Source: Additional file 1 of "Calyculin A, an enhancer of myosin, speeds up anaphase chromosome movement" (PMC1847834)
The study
The authors film living crane-fly (Nephrotoma suturalis) spermatocytes, held in a fibrin clot and perfused with insect Ringer's solution with or without drugs. They test whether Calyculin A, which inhibits the phosphatase that dephosphorylates myosin, affects chromosome movement and cytokinesis.

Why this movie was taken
It is the control, a cell in meiosis I without Calyculin A, for comparison with treated cells. Single panel, phase-contrast (objective NA 1.3), greyscale, no fluorescent marker. These cells have three autosomal bivalents, which separate as pairs of half-bivalents, and two smaller univalent sex chromosomes; according to the caption, two of the three autosomal pairs are in focus. The printed clock (hours:minutes:seconds, dated Sep. 26, 2005) runs from 12:29:14 to 13:04:05, about 35 min. Time-lapsed images taken from a real-time recording, played at 120× the recorded speed, so roughly 8 s apart (calculated). No scale bar.

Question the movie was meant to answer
In an untreated cell, how and when do the autosomes, the sex chromosomes and the cell outline move or change during meiosis I?

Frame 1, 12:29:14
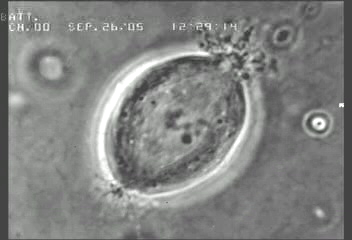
This is a crane-fly primary spermatocyte, whose spindle must separate three paired autosomes (bivalents) and two unpaired sex chromosomes (univalents) before the cell divides. Kinetochore microtubules link the chromosomes to the poles. In earlier work on these cells, the autosomal half-bivalents move poleward first while the univalents wait near the equator and segregate later; an actin-myosin ring then pinches the cell in two. Myosin is switched on by phosphorylation and off by a phosphatase, so the study asks whether blocking that phosphatase alters chromosome movement as well as cleavage. This undrugged cell provides the normal timing.

The cell appears to be in metaphase I, or just short of anaphase. Dense chromosomes lie in a loose band across the middle of the clear spindle region, and no two separating groups are evident. The spindle probably runs along the cell's long axis, roughly perpendicular to that band. It excludes larger organelles, leaving a dark granular mantle, probably rich in mitochondria, around it. The irregular dense mass is probably an autosomal bivalent; the compact round body beside the band could be a univalent or a bivalent seen from another angle, so later movement must decide. The smooth oval outline has no furrow, so cytokinesis has not visibly begun.

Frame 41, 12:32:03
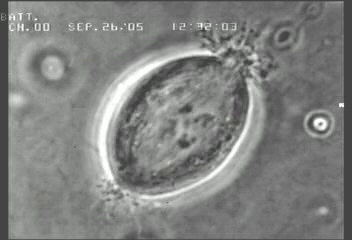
The cell has entered anaphase I: homologous partners are letting go and their half-bivalents are being drawn toward opposite poles. The irregular mass was indeed an autosomal bivalent. Its two lobes first pull apart at a widening notch, are clearly separate by about 12:30:42, and keep spreading along the cell's long axis. Fine striations parallel to this axis support the spindle orientation inferred earlier. Loss of arm cohesion, probably through separase, would release the partners so that shortening kinetochore fibres can move them; neither cohesin nor individual microtubules are resolved here.

The round body now looks less like a univalent. It shifts slightly toward the lower pole while a fainter, elongated chromosome on its other side moves toward the upper pole, so they are probably the second autosomal pair. Small dense bodies remaining between the groups may be sex univalents, but their identity is uncertain. The outline stays oval and unfurrowed, so autosomal separation begins before visible cleavage.

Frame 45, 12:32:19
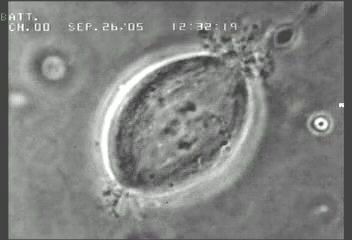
The cell remains in early anaphase I, with no clear further separation of the half-bivalents in these 16 s. In other crane-fly spermatocytes each half-bivalent travels at about 0.5 µm per minute on average (PMC11611174), so only about 0.1 µm of movement would be expected here. The chromosomes blur and then sharpen as the focal plane shifts, so their changing darkness and lobed shapes do not show condensation or splitting.

The refocused view supports the two-pair reading. The four main chromosome masses can be matched as two couples, each lying along the spindle's long axis, as expected for half-bivalents drawn toward opposite poles by kinetochore fibres. The small dark body near the spindle margin comes into view with the change of focus; it is probably an organelle, though a univalent cannot be excluded. The cell outline has no furrow, so any early assembly of the contractile ring has not yet deformed the cortex.

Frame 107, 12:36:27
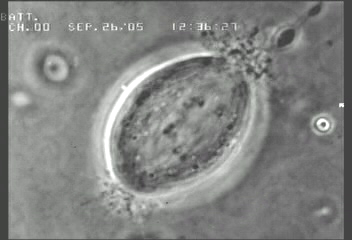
The spermatocyte is now well into anaphase I, but its chromosomes do not all move alike. Over these four minutes the gap of the narrower autosomal pair grows by roughly a third to a half, while that of the other pair grows by well over a half and takes a clear lead. The difference lies mainly in one half-bivalent of the narrower pair, the one bound for the lower pole: after about 12:33 it hardly advances, while its partner and both members of the other pair keep moving. Partners in these cells usually travel at about the same speed (PMC11611174), so this fibre was probably shortening slowly or meeting more resistance; focus on the trailing arms could exaggerate the difference. No partners rejoin. Because the cell has not obviously lengthened, most of the separation probably comes from anaphase A, in which kinetochore fibres shorten and draw the half-bivalents poleward.

One half-bivalent shows a compact leading lobe with a fainter tail toward the equator, as expected if its kinetochore leads and its arms trail.

No distinct univalent can be picked out in the interzone, so the sex chromosomes may be out of focus. The cortex is still unfurrowed, so autosome movement is well advanced before visible cleavage.

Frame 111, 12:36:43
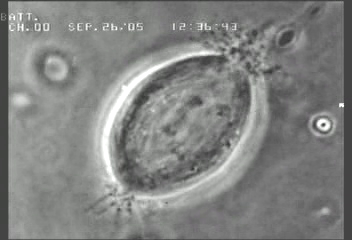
The spermatocyte remains in anaphase I, with no measurable further separation of its half-bivalents. At the typical crane-fly speeds given earlier, 16 s would move each one only a fraction of a micrometre, less than the change in appearance caused by refocusing.

The focal sweep does suggest how the spindle lies in depth. The two half-bivalents nearer the lower pole stay distinct while their partners fade, then the upper-pole members, especially one, sharpen as the lower ones blur. The spindle axis is therefore probably tilted slightly through the cell, so the gap seen in projection would underestimate the true separation.

A faint elongated streak lies between the partners of one pair at the new focus. It could be a trailing chromosome arm, a spindle-fibre bundle or an out-of-focus univalent, so the sex chromosomes remain unidentified. The cortex still bulges smoothly around the equator, with no furrow.

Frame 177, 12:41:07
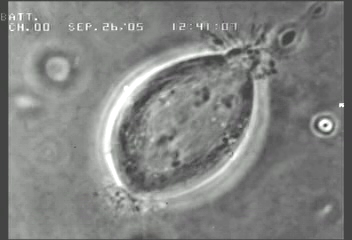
The spermatocyte continues anaphase I, with all four in-focus autosomal half-bivalents moving poleward. Over these 4 min 24 s, one pair's gap grows by roughly half and the already wider pair's by about a quarter. These are similar absolute gains, so the two pairs are probably moving at comparable speeds. The lower member of the narrower pair, which had lagged, now keeps pace with its partner, and no chromosome reverses. The cell gains little length, so shortening kinetochore fibres still best explain most of the motion.

Several half-bivalents now look hooked or two-lobed, with part of the mass lagging toward the equator, as expected if arms trail behind pulled kinetochores. Fine striations persist between the groups, consistent with remaining spindle microtubules.

A blurred grey body between the partners of the narrower pair stays near the equator through most of this interval while the half-bivalents on either side move away from it. A body that stays behind cannot be half of a separating autosome pair, so it is probably an out-of-focus univalent waiting at the equator, although material trailing between the partners is not excluded. The flanks are slightly flatter in places, yet no paired indentation marks the equator, so autosomes are well separated before visible furrowing.

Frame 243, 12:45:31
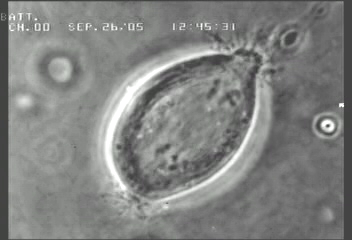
The spermatocyte is in mid-to-late anaphase I, and its autosomal half-bivalents are still being drawn toward the poles, but more slowly than before. The narrower gap grows by about a quarter and the wider one by only about an eighth. The lead pair nearly stops between about 12:43 and 12:45, while the other pair keeps separating, so the two become more nearly level. The lead pair's kinetochore fibres may be short by now, or their shortening may have paused; the frames cannot tell these apart. Both groups now approach the ends of the clear spindle region, while cell length hardly changes, so anaphase A probably still dominates.

The upper half-bivalents have drawn out along the spindle axis, one opening into a V or hook, which fits arms trailing behind pulled kinetochores. The lower ones look two-lobed, probably for the same reason, although focus contributes.

Faint striations cross the interzone. The grey equatorial body keeps its place until about 12:44:30 and then fades into them, so a waiting univalent remains likely but unproven. The equatorial cortex is still convex, so no furrow has begun nearly 15 minutes after the autosomes first separated.

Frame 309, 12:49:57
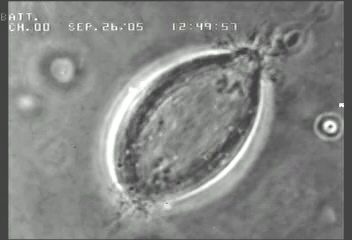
The spermatocyte is in late anaphase I, and its autosomal half-bivalents speed up and gather near the poles. Both gaps widen by roughly a third, about twice the absolute gain of the previous interval. The surge begins just before this interval opens, and it ends the lead pair's near stop; exhausted kinetochore fibres therefore cannot explain that slowing. What released the movement is not visible; renewed fibre shortening is likely. The upper half-bivalents make most of their advance before about 12:49 and then slow, while the lower ones keep going. At each end the two half-bivalents now lie nearly level and close together, as expected if kinetochore fibres draw them toward a common pole. The upper chromosomes still show splayed lobes, probably trailing arms, while the lower ones are harder to separate from nearby granules.

The cell has become slightly slimmer with flatter flanks, but has gained little length. This may reflect early cortical tension; no local indentation marks a furrow. Faint striations remain in the interzone. Vague grey patches appear there intermittently, but none moves consistently enough to be called a univalent, so sex-chromosome segregation remains undocumented.

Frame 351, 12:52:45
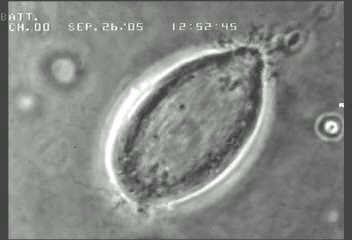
The spermatocyte's autosomes have almost finished their poleward travel. Over these 2 min 48 s, the gaps between partners gain less than a tenth, whereas earlier intervals showed clear gains. The upper half-bivalents have practically stopped, while the lower ones still creep toward their pole, partly because that end of the cell also shifts outward. Kinetochore fibres are probably nearing their shortest length. The upper half-bivalents still show splayed lobes, and the lower ones are increasingly hard to tell from the surrounding granules.

Two small, sharp dark bodies are now distinct in the interzone. One has edged toward the lower pole, while the other comes into view late and shifts toward the upper pole. They look too small for univalents and are more likely granules or organelles entering the space the chromosomes left. A larger, vague grey patch near the equator at the end could be an out-of-focus univalent, but it is not tracked long enough to say.

The flanks are a little flatter, yet neither shows a paired equatorial indentation, so furrowing is still not visible about 22 minutes after autosomal separation began.

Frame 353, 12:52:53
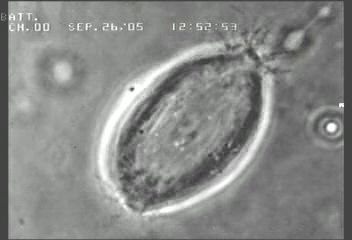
The spermatocyte is still in late anaphase I, and 8 s is too short for measurable chromosome travel; most of what differs comes from a new focal plane. The upper half-bivalents fade and the lower ones stay hard to tell from granules, so neither group can be said to have moved.

The new plane does strengthen the case for waiting sex chromosomes. Where a vague grey patch lay near the equator, one or two dark, irregular bodies come into focus between the autosomal groups and remain in the next frame. They are probably univalents, which in earlier work stay near the equator while autosomes separate, but only poleward movement would confirm this.

The sharp dark body nearer the upper pole blurs out, so it lies at another depth, as expected of a small granule. Striations along one side of the interzone sharpen, consistent with persisting spindle microtubules. The equatorial cortex still shows no furrow.

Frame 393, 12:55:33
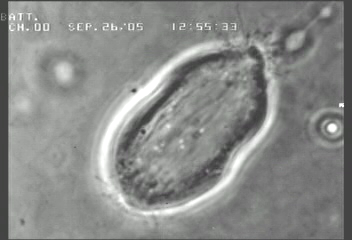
The spermatocyte has begun cytokinesis: its equatorial cortex is now being pulled inward, about 24 minutes after the autosomes first separated. One flank flattens first and is indented by about 12:54:41; the opposite flank follows by about 12:55:05, and by the end both face each other across the spindle's middle. An actin-myosin ring, its myosin activated by phosphorylation, probably drives this, positioned by signals from the spindle, although neither ring nor signal is visible. The uneven start could mean that one side contracts earlier or is less restrained by the clot. The blunter lower end may reflect cytoplasm displaced by the constriction.

The two candidate univalents start to part at the same time. The darker one keeps its place on the lower side of the furrow plane. Its fainter companion lies nearly level with it until about 12:54:45, then shifts along the spindle toward the upper pole, and their spacing along the axis nearly doubles by the end. This fits earlier work, in which the univalents leave the equator only after the autosomes reach the poles, as the spindle elongates (PMC8218814). Striations still run between the autosomal groups, so probable spindle microtubules persist as the furrow starts.

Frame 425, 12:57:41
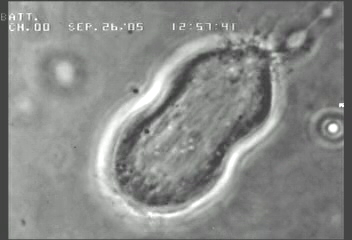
The spermatocyte's cleavage furrow is deepening from both sides, turning the oval cell into a peanut shape. Over these 2 min 8 s the waist narrows by roughly a tenth, without an obvious pause or relaxation. The shallower flank becomes clearly concave, so constriction now acts across the spindle's middle, as expected of a closing actin-myosin ring. The upper end loses its point, broadens and moves slightly outward, probably as cytoplasm is pushed from the waist into the future daughters. The granular mantle moves inward with the cortex.

Striations still cross the waist, consistent with spindle microtubules that the ring will probably gather into a bundle as it closes. A dark patch near the upper pole, probably a half-bivalent that has finished travelling, shifts outward with that end and keeps its distance from it. This could reflect spindle elongation or the whole end being pushed out. The darker candidate univalent stays just on the lower-daughter side of the furrow plane. Its companion, on the other side, fades toward the end of the interval, and their spacing changes little.

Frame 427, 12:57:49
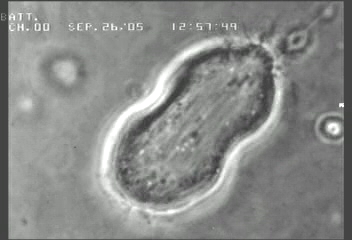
The spermatocyte is still in early cytokinesis, and 8 s is too short for much ring closure or chromosome travel. The waist looks slightly more sharply cut only when the focal plane shifts, so the furrow cannot be said to have deepened.

The new plane brings back the upper autosomes: dark, irregular lobes lie side by side near the upper pole, where a single vague patch was followed before. They are probably two half-bivalents that have finished travelling and remain condensed, with no nuclear envelope evident around them. Their counterparts at the lower pole cannot be picked out reliably among small dark granules.

The darker candidate univalent sharpens into a compact body in the same place, just on the lower-daughter side of the waist. It is therefore a real object rather than a blur. Its fainter companion is also just visible again, on the upper-daughter side and at about the same distance as before. Striations run through the waist more clearly, so probable spindle microtubules still span the closing furrow.

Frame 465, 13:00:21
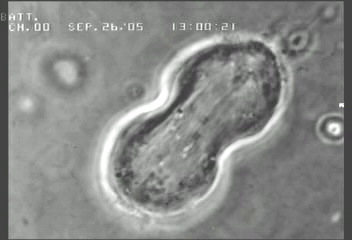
The spermatocyte's cleavage furrow keeps closing, and the waist narrows by roughly another eighth in 2 min 32 s. Both flanks fold inward gradually, without pausing or springing back, as expected of an actin-myosin ring that keeps contracting. The daughters become rounder, the upper one most obviously, probably because cytoplasm leaves the waist while cortical tension smooths the ends.

The two candidate sex chromosomes are now clearly a pair, and they are parting. The fainter one becomes as distinct as its partner from about 12:58:41 and moves steadily toward the upper pole, while the other stays on the lower side of the furrow plane; their spacing along the spindle grows by about 40%. Focus is steady here, so this is real movement. They are most probably the X and Y univalents separating to opposite daughters, as expected after the autosomes have arrived. The upper end of the cell moves outward as well, so neither has clearly come closer to its pole. The elongating spindle may be carrying them, with or without fibre shortening.

Dark lobes, probably autosomal half-bivalents, stay near the upper pole without clear travel relative to it. Striations still pass through the waist, so probable spindle microtubules are being hemmed in by the furrow rather than severed.

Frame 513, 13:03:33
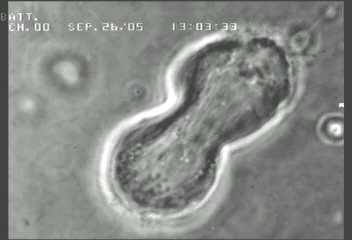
The spermatocyte's cleavage furrow is still closing, narrowing the waist by about a sixth in 3 min 12 s, only slightly more slowly than before. The lower daughter stays smooth and round, but the upper one loses the rounding noted earlier: its polar cortex develops a small notch and a bulge, its flank becomes angular, and the cell lengthens slightly at that end. Pressure from the contracting actin-myosin ring is probably pushing cytoplasm against a locally weaker polar cortex; tethering to the clot or spindle elongation could also contribute.

Dark lobes near the upper pole, probably autosomal half-bivalents, become clearer and shift outward with that end, so this is not clear travel relative to the pole.

The two probable univalents still straddle the furrow plane. Their spacing grows by only about a tenth and levels off after about 13:02, roughly three times what it was before furrowing. One now lies on each side of the waist, so each daughter would receive one, but both remain far from the poles. Striations curve inward through the waist, consistent with spindle microtubules being bundled by the ring, and a broad cytoplasmic connection remains between the daughters.

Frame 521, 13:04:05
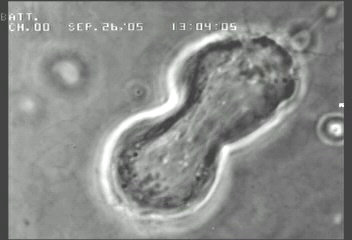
The spermatocyte's upper daughter is pushing out its polar cortex while the cleavage furrow goes on closing at its earlier pace, a change of only a few percent in 32 s. The flank next to the pole swells steadily into a rounded lobe, and a second notch sets it off from the rest of the polar cortex. Granular cytoplasm fills the lobe, and a small dark granule sharpens at its base. This strengthens the earlier idea of pressure acting on a locally weak cortex. In other dividing cells, such polar blebs release pressure generated by cortical myosin. Uneven attachment to the clot remains possible, since the lower daughter stays smooth.

The probable autosomal half-bivalents keep their place near the upper pole, and the two probable univalents, now fainter, stay on opposite sides of the waist without parting further. Striations still cross a broad cytoplasmic bridge. The recording therefore ends with cleavage incomplete, about 33 minutes after autosomes first separated and 9 minutes after furrowing became visible; the univalents have begun to segregate but have not reached the poles.

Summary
This undrugged primary spermatocyte begins in or near metaphase I (12:29:14), with paired autosomes near the middle of the spindle. By about 12:30:42 two pairs have begun separating. Their half-bivalents move poleward, probably pulled by shortening kinetochore fibres, with arms apparently trailing. Their speed is uneven: one hardly advances from about 12:33 to 12:36, the lead pair nearly stops at about 12:43 to 12:45, and both pairs then speed up. They gather near the poles by 12:49:57, and little further travel is clear by 12:52:45.

The cell becomes slimmer and probably 10 to 15% longer before furrowing. In these cells the spindle stays at constant length while the autosomes move (PMC8218814), and the chromosome gap grows far more than the cell, so most separation is probably anaphase A.

From about 12:54:41 several changes coincide. The cortex indents on one flank and by 12:55:05 on the other, presumably through an actin-myosin ring. Two dark bodies at the equator, probably the univalents, start to part along the spindle, and the upper end of the cell begins to move outward with its autosomes. The cell is peanut-shaped by 12:57:41. Furrowing continues at a nearly steady pace to 13:04:05, when a broad cytoplasmic bridge remains, still crossed by probable spindle microtubules.

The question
The movie answers most of this. Two autosomal pairs separate without visible reversal (12:30:42 to about 12:50; compare 12:29:14, 12:36:43 and 12:52:45), though not at constant speed. The outline first slims, then furrows about 24 minutes after autosome separation begins and narrows to a little over half its earlier width by 13:04:05, without finishing cleavage.

The sex chromosomes are probably seen, though no marker identifies them. Two bodies near the equator (clear from 12:52:53) wait there until about 12:54:45. One then moves toward the upper pole while the other stays on the lower side of the furrow. Their spacing along the spindle roughly triples by about 13:02 and then levels off. They end on opposite sides of the waist, still far from the poles. Without a scale bar, absolute speeds cannot be measured. One control cell cannot show what Calyculin A changes.

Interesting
1. Furrowing, parting of the probable univalents and outward movement of the upper end begin within about a minute of each other. The cell lengthens by roughly another tenth during furrowing. In other crane-fly spermatocytes univalents segregate as the spindle elongates (PMC8218814). Neither body clearly nears its pole here, so elongation may carry them; fibre shortening is not excluded. The timing is fairly certain, the cause is not. Labelled poles and kinetochores would separate the two.

2. One flank furrows about 24 s before the other. The ring may assemble unevenly, the spindle may lie closer to that side, or the clot may restrain the other flank. I am moderately sure of the order, since focus affects it. Labelled myosin and tubulin, imaged in three dimensions across many cells, would test this.

3. The upper polar cortex swells from 13:00:21 to 13:04:05; the lower daughter stays smooth. A bleb could relieve pressure from contraction, yet the waist keeps narrowing at almost the same rate, so the swelling does not visibly weaken the furrow. The swelling is clear, its cause speculative. Membrane and actin labels would show whether the membrane detaches; locally weakening the polar cortex would test whether pressure drives it.

